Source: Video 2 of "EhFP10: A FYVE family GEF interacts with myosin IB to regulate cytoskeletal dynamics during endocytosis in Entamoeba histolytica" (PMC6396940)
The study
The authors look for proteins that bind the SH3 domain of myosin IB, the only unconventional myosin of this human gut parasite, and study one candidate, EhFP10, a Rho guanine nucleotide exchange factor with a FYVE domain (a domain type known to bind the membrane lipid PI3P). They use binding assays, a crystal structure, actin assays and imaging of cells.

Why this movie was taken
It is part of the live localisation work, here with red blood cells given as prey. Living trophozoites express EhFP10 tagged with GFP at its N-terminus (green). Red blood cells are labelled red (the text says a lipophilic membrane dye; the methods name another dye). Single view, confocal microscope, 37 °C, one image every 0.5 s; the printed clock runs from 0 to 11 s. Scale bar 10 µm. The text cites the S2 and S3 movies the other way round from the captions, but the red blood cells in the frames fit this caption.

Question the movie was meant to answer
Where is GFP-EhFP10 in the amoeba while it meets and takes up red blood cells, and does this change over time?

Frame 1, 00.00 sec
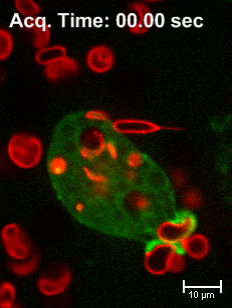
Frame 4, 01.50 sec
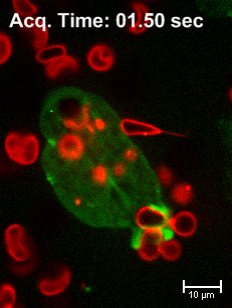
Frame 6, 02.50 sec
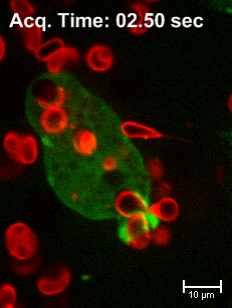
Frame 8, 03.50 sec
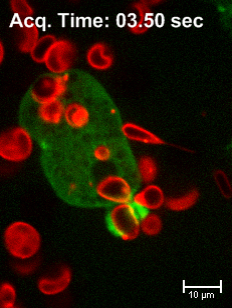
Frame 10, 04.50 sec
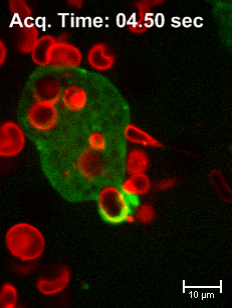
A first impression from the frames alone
EhFP10 leaves the cup from its inner side outward, ending at the neck, in two successive meals. Seen: GFP covers much of the first prey's flank, then a band, then only the neck, and the parted meal has no bright rim. The second prey repeats this: crescent, V-shaped sheath on a teardrop, then neck only. Inference: the binding state for EhFP10 may be lost with membrane age, travelling behind the advancing rim. Its FYVE domain would predict PI3P binding, which in many phagocytes rises after sealing, so loss before or at sealing suggests that PI3P binding alone does not set this pattern.

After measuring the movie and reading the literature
Amoeba protein leaves the engulfing cup base first
In one filmed amoeba swallowing two red blood cells, the tagged actin-bundling protein EhFP10 withdrew from the inner side of each cup towards the closing neck, and on the one meal seen from the start it first lined the base and then left it within about two seconds, much like the actin clearing known in macrophage cups.

What cannot be tested comes first: there is one cell, one plane, no actin, lipid or membrane channel, and no second prey movie. The pattern is seen; its cause is not.

When this amoeba takes in red blood cells, GFP-EhFP10 moves along the cup. On the second prey, followed for 18 frames, the base is bright at first contact (2.3-2.5 times cytoplasm, frames 1-3), falls to cytoplasm level by frames 5-6, and is darker once the dark prey fills the sampled rim. The bright zone meanwhile climbs both flanks, reaches the outer pole at frames 9-10, and shrinks towards the neck. Sampling without the red outline agrees to frame 11. On the first prey only the late retreat is filmed, and one side is a wall shared with the second cup. So the retreat to the neck is seen in 2 of 2 overlapping meals, and the early bright base that empties in 1 of 2. The second meal begins at frame 1, not at 5.5 s.

The trailing edge is not perfectly smooth: on the right flank it stalls in frames 4-9, and the second prey is blurred as its base dims. Bleaching does not explain it: cytoplasm stays level, and summed cup signal rises by about half before falling late. Internal red objects show no continuous rim in 40 observations (median 0.96, with scattered brighter points), though the freshest phagosomes fell outside that test.

The best reading is that EhFP10 marks the machinery that pushes and closes the cup. Macrophage actin and active Rac/Cdc42 clear from the base as the rim advances and finish at the scission site; EhFP10 binds actin and colocalises with it more at the tip. Yet the paper reports actin at the base too, so EhFP10 may not simply follow it. Squeezing through a standing collar probably adds to the later retreat but explains poorly the early loss at an open cup.

The membrane-age idea needs trimming: of three macropinosomes measured, two keep the inner side brightest around closure and none loses its base first. The doubt about PI3P is better supported, since PI3P is reported at the bottom of unclosed cups here, though a relative, EhFP4, does not bind lipid through its FYVE domain, so PI3P binding was never certain.

The source paper states the shift to the tip on closure and the missing phagosome rim, shows this movie as a montage and compares base with tip in fixed cells. The early bright base, its emptying and the timing are not described. EhAGCK2 leaves amoeba phagosomes base first, but after closure. This is a new example of a known pattern, in one cell.

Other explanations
1) Mechanical passage: prey squeezed through a GFP-rich collar that stays at the mouth, without molecular clearing; 0.2 as main cause. For: after frame 12 the prey is a teardrop drawn through a persistent collar, and GFP stays there to frame 23; for the first prey only this late phase is filmed, so 1 of 2 meals cannot exclude it. Against: the second prey's base falls from 2.3x to 1.0x in frames 3-6 while its outer pole is still open. No mark on the membrane lets us separate sliding from loss.
2) Plane or geometry (rolling prey, thin sheets, focus): 0.1. For: single plane; second prey blurred in frames 3-6, just when its base dims; right flank stalls. Against: the band's order holds over 16 frames; the bright base lies in a thin sheet and the dark base beside thick cytoplasm, opposite to a volume effect.
3) Other causes, including a purely PI3P cue: 0.05.
Membrane-age rule (a possible mechanism within the best explanation, not a separate share): about 0.15 as written. For: a trailing edge follows the leading edge by roughly 2-4 s. Against: 2 of 3 measured macropinosomes keep the inner, older side brightest around closure, so age alone is not enough. Weak point: the S3 second vesicle is level by frame 18 (inner 80, outer 84).

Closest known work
Nearest: PMC4634337 (passages opened): in macrophages on 8.3 um beads, F-actin and active Rac/Cdc42 leave the cup base while pseudopods advance and actin ends only at the scission site; PI3K dependent. Same order and end point; differs in cell, molecule and time scale (minutes v. seconds). PMC6396940 (source, opened): tip shift on fusion and no phagosome rim are stated. PMC5524646 (passages opened): EhAGCK2 in E. histolytica dissociates from the base of newly formed phagosomes; same polarity, but after closure. PMC4192601 (passages opened): EhAK1 mainly at the advancing end, not so much at the base, absent from phagosomes. PMC3531509 (passages opened): EhCaBP3 gathers at the attachment site, then moves to the cup tips, but stays on phagosomes. PMC8648123 (passages opened): EhGEF in cups until closure, zipper-like, not on phagosomes. PMC6563779 (review, passages opened): PI3P at cup bottom before closure; EhFP4 binds lipids through its C-terminal domain, not FYVE. PMC8585483, PMC13142426 (abstract openings only): actin and myosin 1e/f in macrophage cups. Left as new: the timed base-first clearing of EhFP10 before sealing, in one cell.

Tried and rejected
Bleaching and red bleed-through rejected. Independence of the two meals rejected, since they share a wall and overlap in time. Excess from the single largest bright blob was misleading because the cup splits in frames 1-9; replaced by the sum of all blobs. S1 inner/outer values in frames 10-13 are unreliable because the cup is still open and crosses the dividing line. The second S1 vesicle was only viewed, not measured. No plain membrane or GFP-only movie exists here; GFP alone is reported absent from cups in another paper.

